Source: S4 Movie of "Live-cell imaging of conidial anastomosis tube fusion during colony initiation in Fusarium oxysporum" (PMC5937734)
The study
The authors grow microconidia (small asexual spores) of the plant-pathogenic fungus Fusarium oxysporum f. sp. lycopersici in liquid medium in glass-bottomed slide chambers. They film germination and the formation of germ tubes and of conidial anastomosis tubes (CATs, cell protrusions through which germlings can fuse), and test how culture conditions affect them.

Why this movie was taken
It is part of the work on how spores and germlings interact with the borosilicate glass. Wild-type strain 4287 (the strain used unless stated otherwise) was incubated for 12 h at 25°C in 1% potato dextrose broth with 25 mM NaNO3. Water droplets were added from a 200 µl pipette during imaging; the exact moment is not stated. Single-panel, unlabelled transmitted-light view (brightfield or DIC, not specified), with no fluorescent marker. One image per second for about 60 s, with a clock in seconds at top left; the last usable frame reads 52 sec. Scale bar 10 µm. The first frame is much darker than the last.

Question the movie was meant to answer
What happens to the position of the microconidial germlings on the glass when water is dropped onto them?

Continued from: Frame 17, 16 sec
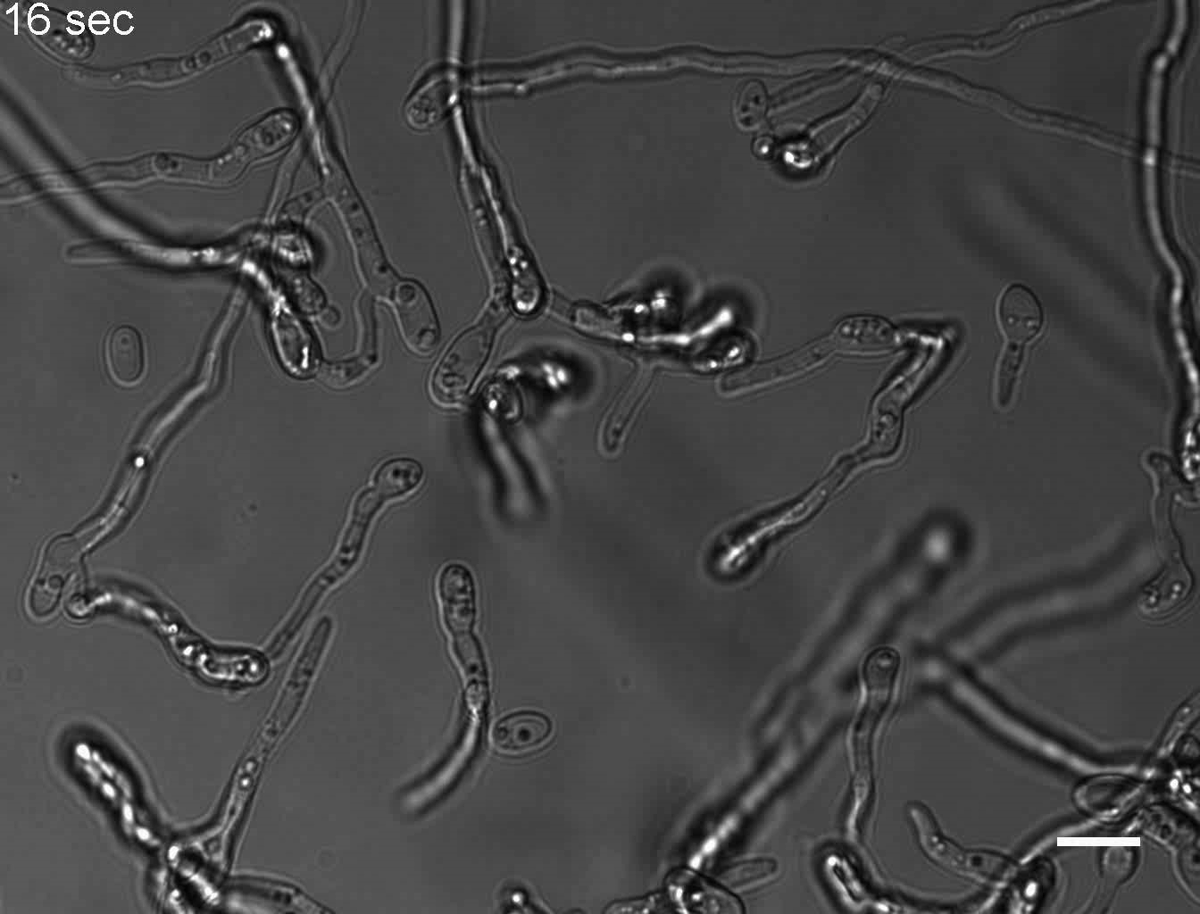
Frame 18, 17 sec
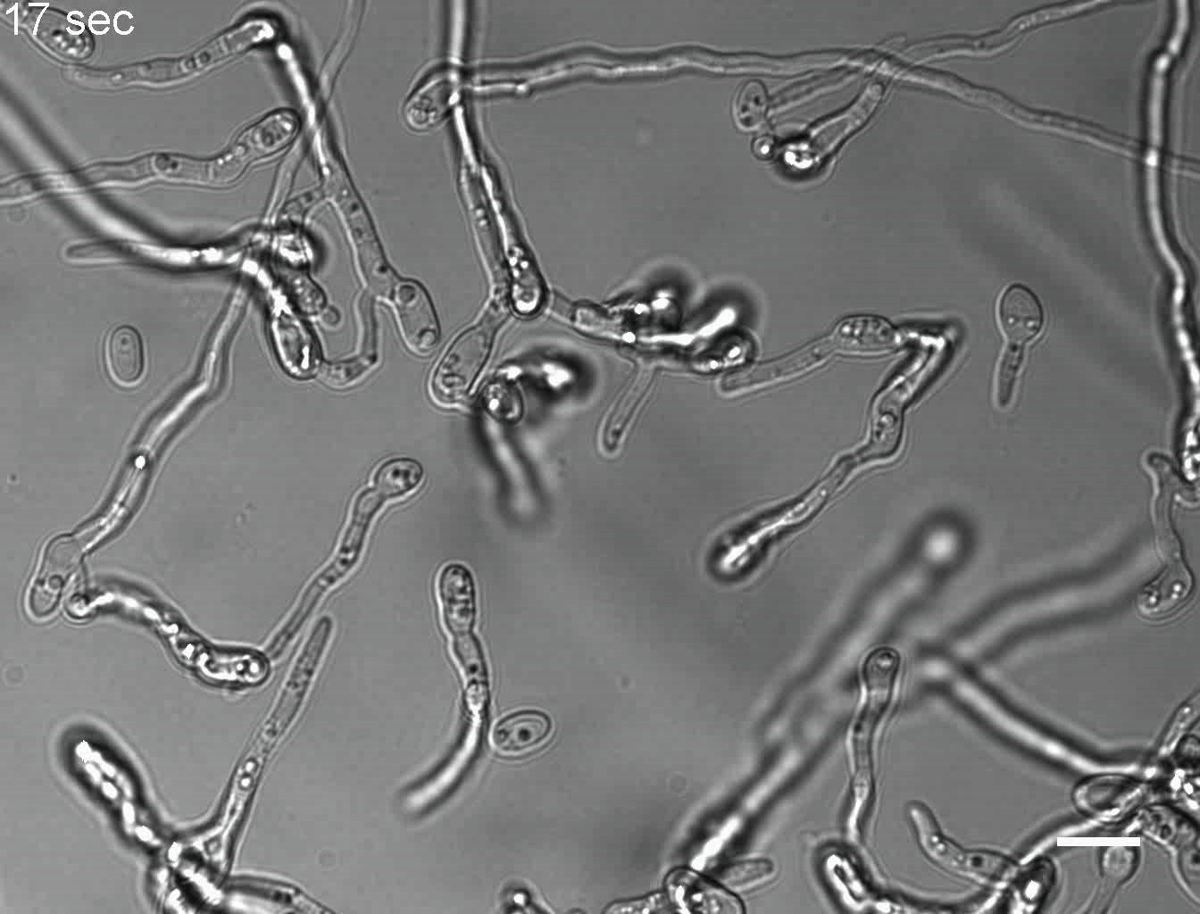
The germlings on the glass stay where they were, so this second still gives no test of their adhesion. The possible CAT contact, the tapered tube beside it and the spore next to the curved germling keep their positions, and the vacuoles and granules hold their order. The branched hypha's free tip also shows no clear movement, so flow near the glass is probably still weak.

The faint hypha above the short-tubed spore returns to its earlier full-light outline as the light recovers, and the blurred hypha hanging from the central cluster does the same. Two separate hyphae regaining the same place and shape together point to the illumination: a passing pipette or tilted liquid surface can change the angle of the light, which distorts out-of-focus cells most. There is no sign that either hypha has moved, so the liquid some way above the glass is probably quiet too.

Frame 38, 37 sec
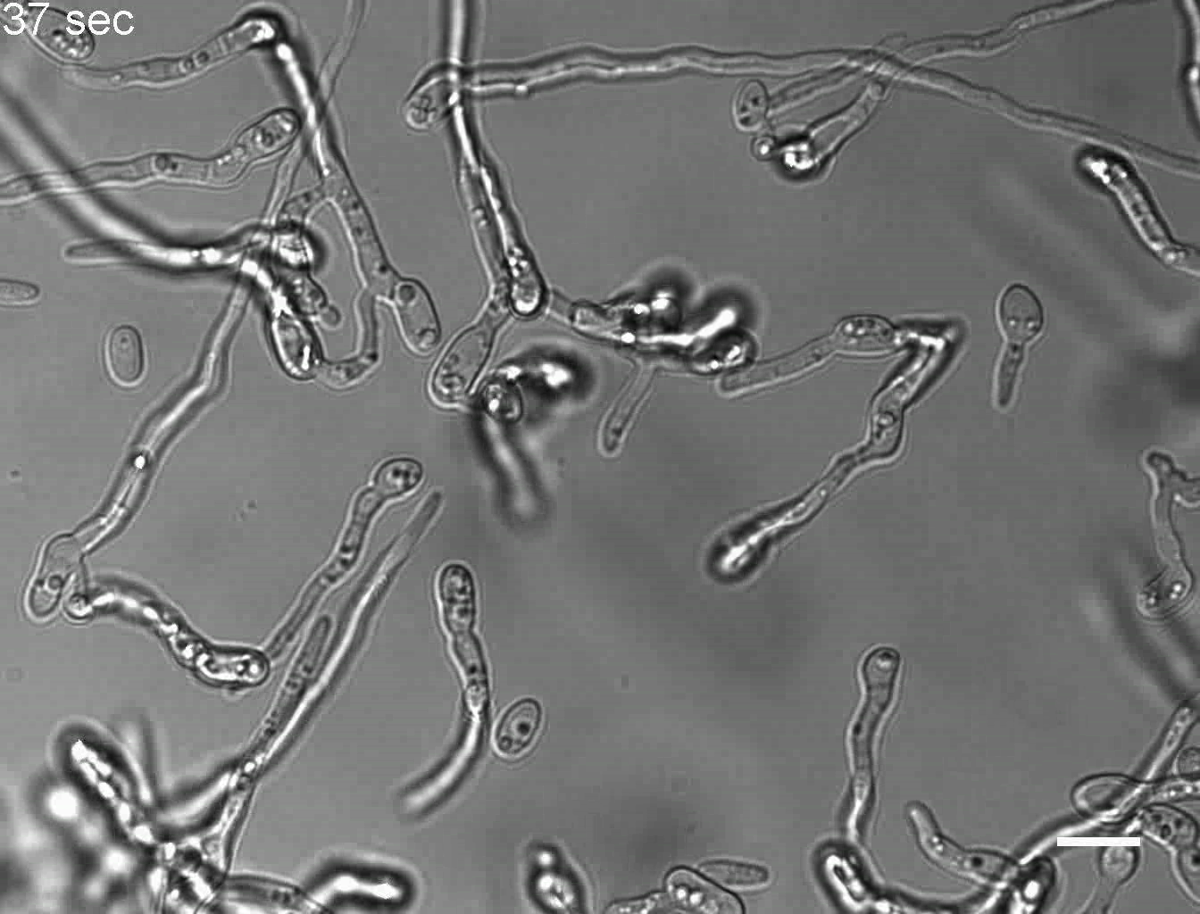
The colony has now met flow strong enough to separate anchored cells from loose ones, and the change is abrupt. The raised hyphae keep their places through 34 sec, including during a deep dimming at 28 sec. By 35 sec the raised branched hypha, the blurred rod-like hypha near it and the long hypha beside the short-tubed spore have left their positions. Other hyphae have arrived with the flow: a long one first stands clear of the tapered tube, then settles along it by 36 sec, and a thin germling appears at the opposite edge. This far exceeds tip growth or the earlier drift, so water almost certainly drove it, although the droplet's impact is not seen. Some hyphae may have swung about a fixed base; others were probably carried off.

The flat germlings and both partners of the possible CAT contact stay within about 0.1 µm. This is the first good evidence of adhesion, probably through secreted glue, though slow flow at the glass also shields them. Several partly raised hyphae also hold, so an anchored base can be enough. The loose spore beside the curved germling turns about 50° between 22 and 29 sec, in quiet liquid, but only slightly as the flow strikes. Its turning is therefore probably Brownian, and its staying put supports a small, pivoting attachment.

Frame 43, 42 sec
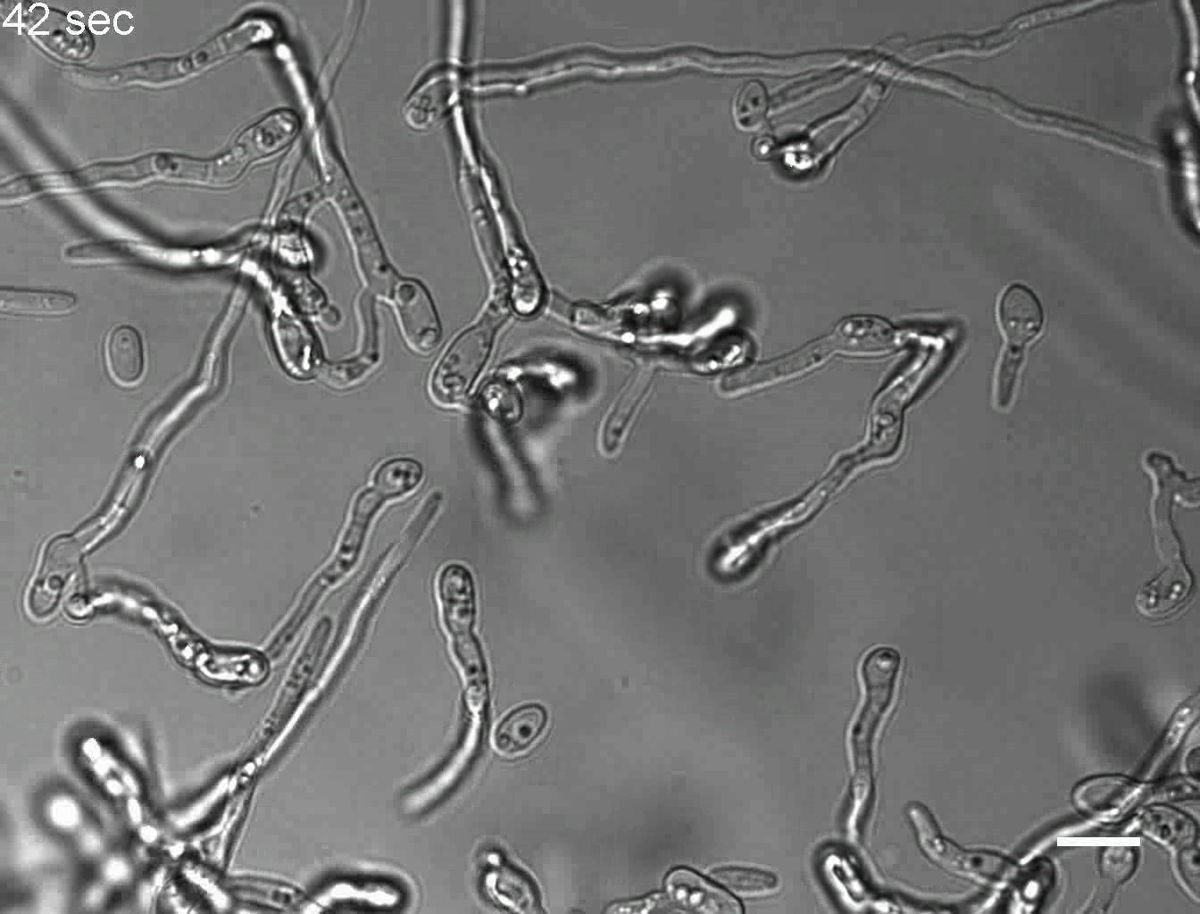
A second pulse of water seems to hit the colony just after 40 sec, and it shows both elastic recovery and lasting displacement. The germlings barely change until then. At 41 sec the raised cluster beside the tapered tube lurches sideways, taking with it the rear of the long hypha that had come to lie along that tube, and by 42 sec the hypha is back and the cluster lies within about 1 µm of its old place. The hypha's far tip hardly moves, so the tip is probably held or sheltered near the glass while the rest flexes. Stiff, turgid walls and anchorage would explain such a quick return, though backflow could help.

Other cells do not recover. The short, thick hypha near the short-tubed spore leaves its place between 40 and 41 sec, and the thin germling at the opposite edge of the field shifts about 4 µm. Both arrived with the first pulse, so they had had only a few seconds to attach and were probably loose. The flat germlings and the possible CAT contact hold through this pulse too, strengthening the case for adhesion. Even the pivoting spore stays beside its neighbour, so its attachment is less fragile than its turning suggested.

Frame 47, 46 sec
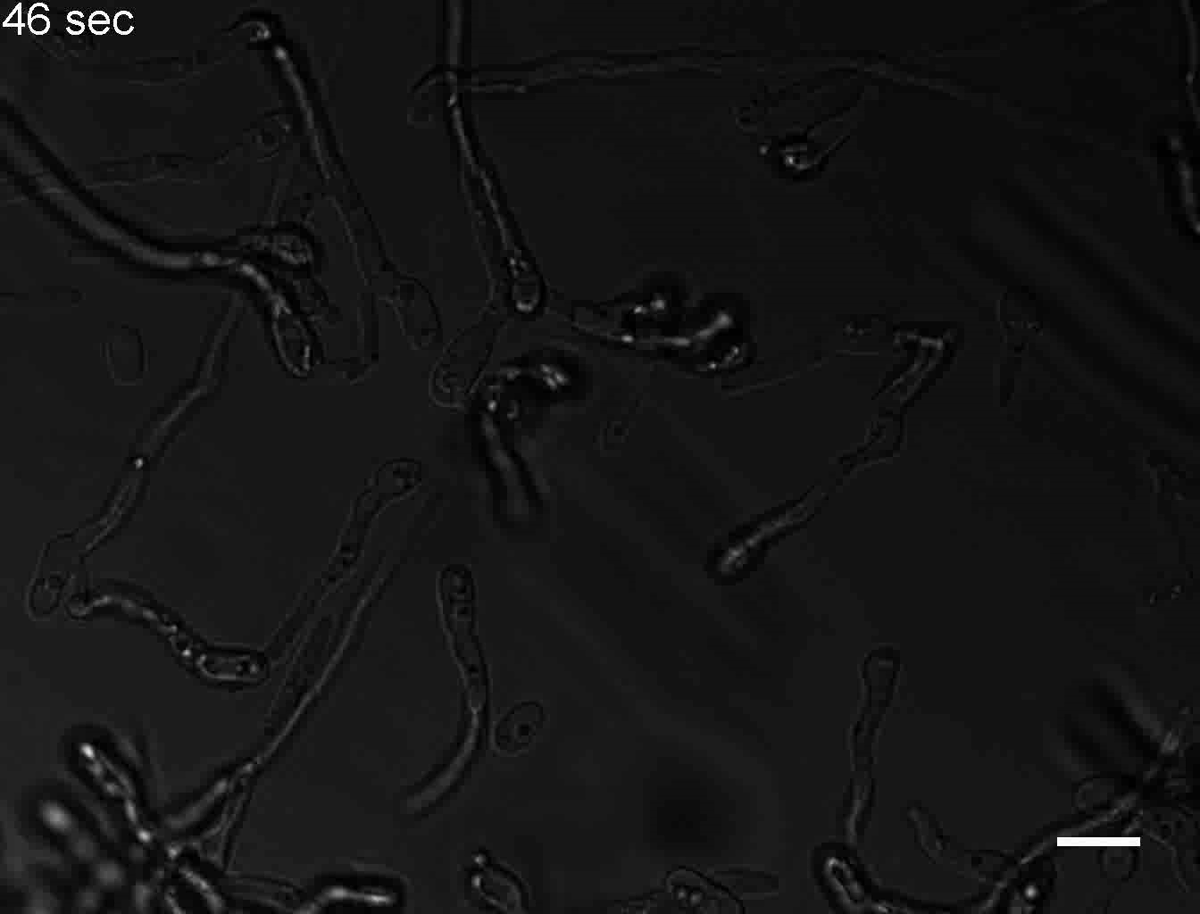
The colony has come to rest after the second pulse. From 42 to 45 sec the raised cluster and the long hypha that sprang back with it hold steady, with no visible further creep. At this scale viscosity overwhelms inertia, so hyphae stop almost as soon as the liquid does, and their walls probably finished their elastic recoil within about a second. The germling shifted at the edge of the field does not return, which suggests it slid or lost its hold rather than bending about a fixed base.

The flat germlings, the possible CAT contact and the pivoting spore keep their places, but in quiet liquid this adds no new test of adhesion. At 46 sec the light drops sharply and the thin, flat cells nearly fade out, yet their faint outlines lie where they were, so none has visibly detached. A pipette or disturbed liquid surface overhead could block the light, but no new flow is evident.

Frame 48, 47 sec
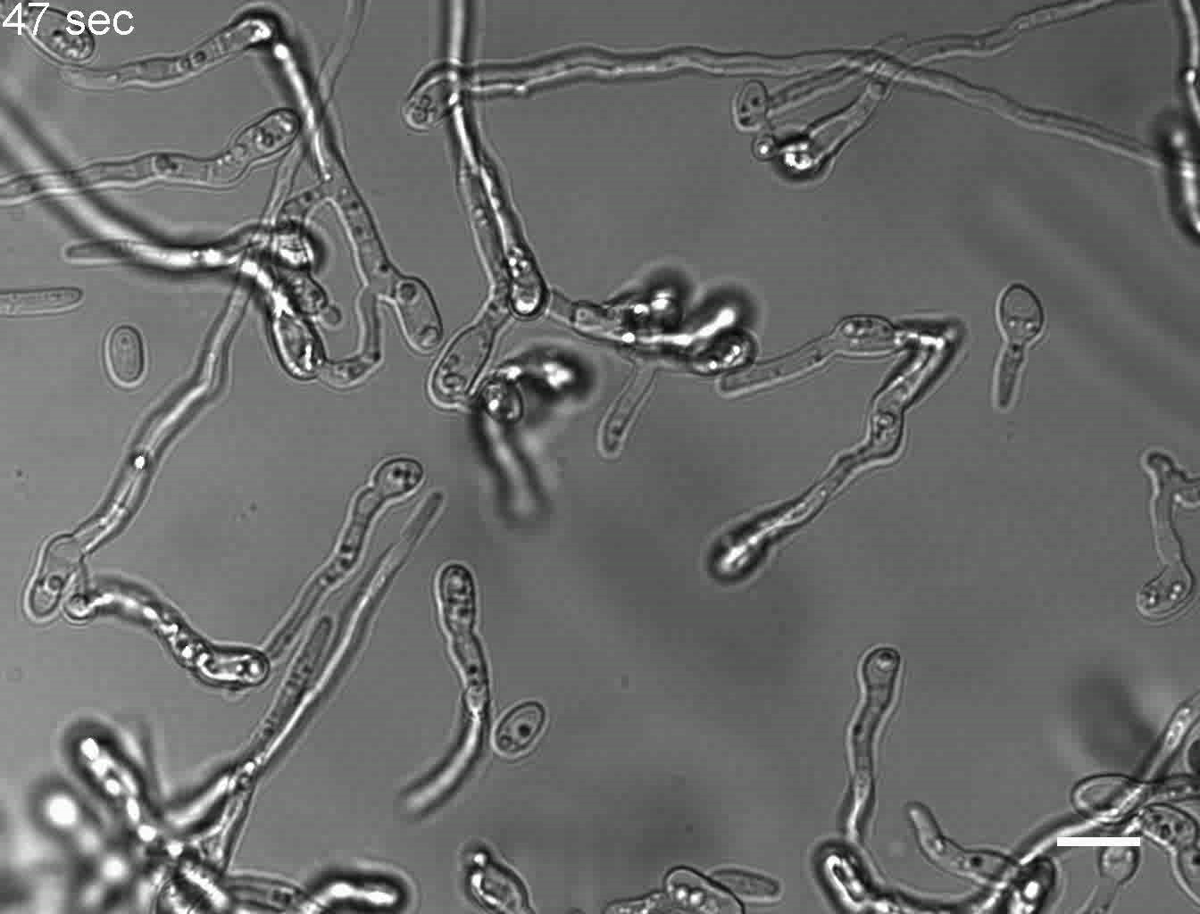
The colony stays at rest through this second, and the returning light confirms that the flat cells nearly lost from view at 46 sec had not detached. The ungerminated spore, the short-tubed spore and the possible CAT contact reappear in their old places. The raised cluster and its long hypha also hold still, so the dimming came without any flow strong enough to move them, and this is no further test of adhesion.

The long hypha's far tip is now sharply focused beside the flat tapered tube, while its rear is thicker-looking and blurred where it joins the raised cluster. This supports the idea that its tip rests near the glass, sheltered or lightly stuck, while the rear flexed in the flow.

The germlings also keep smooth outlines and intact vacuoles, with no visible bursting or swelling. Any dilution by the added water has therefore caused no obvious osmotic damage, probably because the medium was already dilute and rigid walls resist swelling.

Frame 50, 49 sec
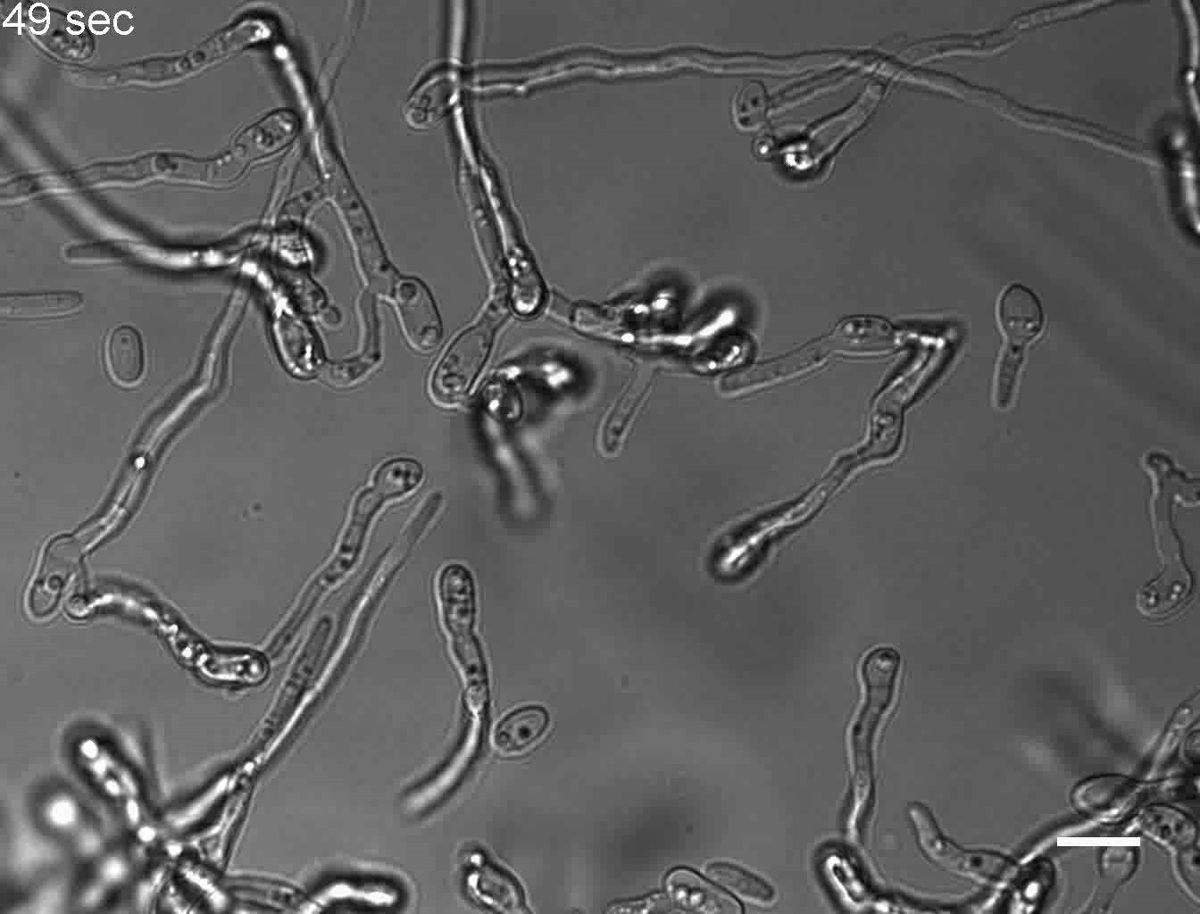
The colony stays at rest apart from its most loosely held cell. The ungerminated spore beside the curved germling turns by roughly 10 to 15° between 47 and 49 sec without leaving its neighbour. A free spore this size in water would turn about 10° in two seconds by thermal motion alone, so no new pulse is needed, though weak flow could add to it. A free spore should also wander by a micrometre or more over the whole movie, and it survived both pulses, so a small tether that permits swivelling remains the best explanation. The tether could be to the glass or the germling wall.

The flat germlings, the possible CAT contact and the long hypha with its raised cluster do not shift, so flow near the glass is weak. Blurred hyphae above the germlings near the edge change outline by 49 sec, suggesting some movement higher in the liquid, but the light dims at the same time.

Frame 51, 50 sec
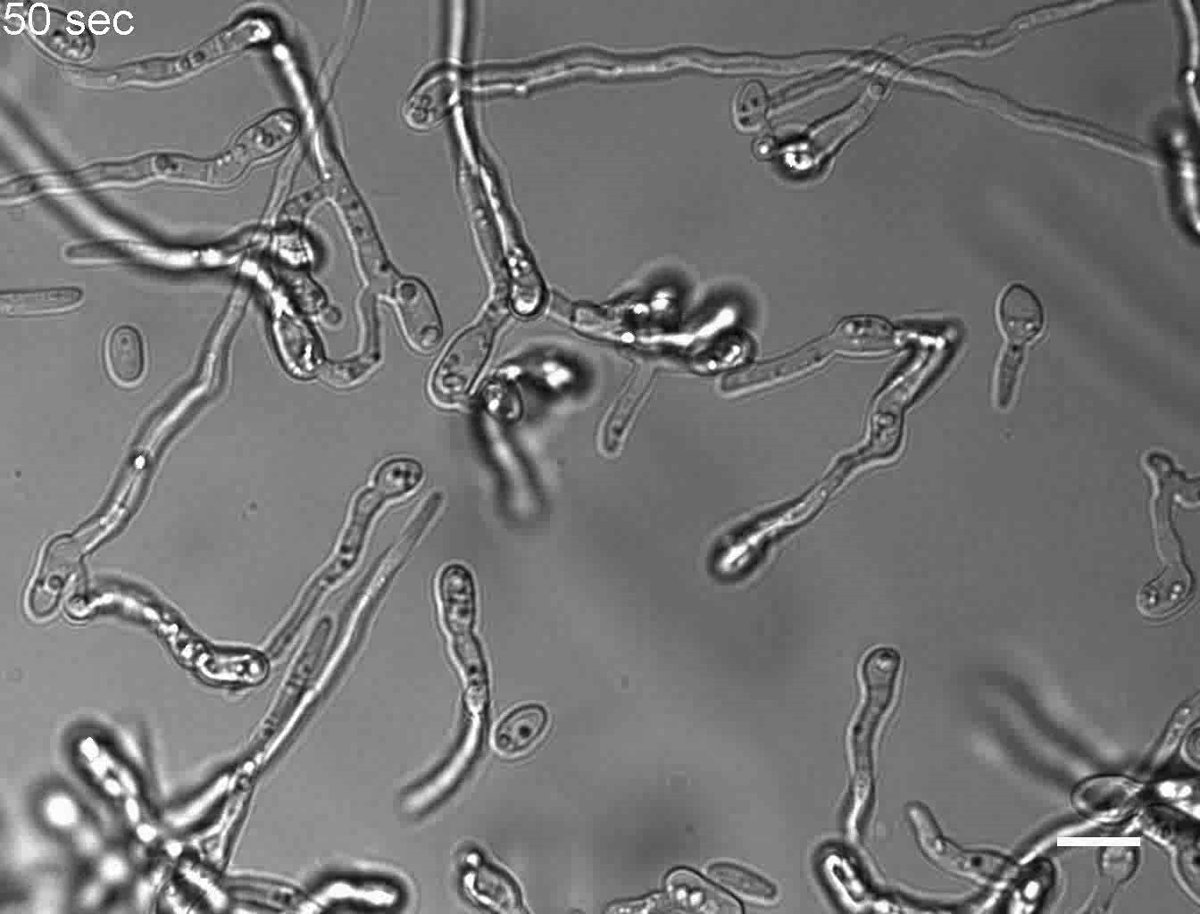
A raised hypha in the cluster at the field's edge now swings through the liquid while the germlings on the glass stay still. Its blurred far end reaches about 5 µm farther out from the cluster than it did a second ago, and its outline is longer and more distinct, as if it is tilting down toward the focal plane. Growth cannot do this in a second, and the brighter light alone would not move one hypha or make its two dark edges lengthen together, so the movement hinted at by 49 sec was probably real. At its base, a bright, refractile body now covers part of a vacuole-filled germling, which suggests that the attached cells are turning too.

The oval spore touching this base barely moves, and the possible CAT contact and the pivoting spore hold their places. A weak new disturbance, felt mainly above the glass, would explain this, although the droplet itself is not visible.

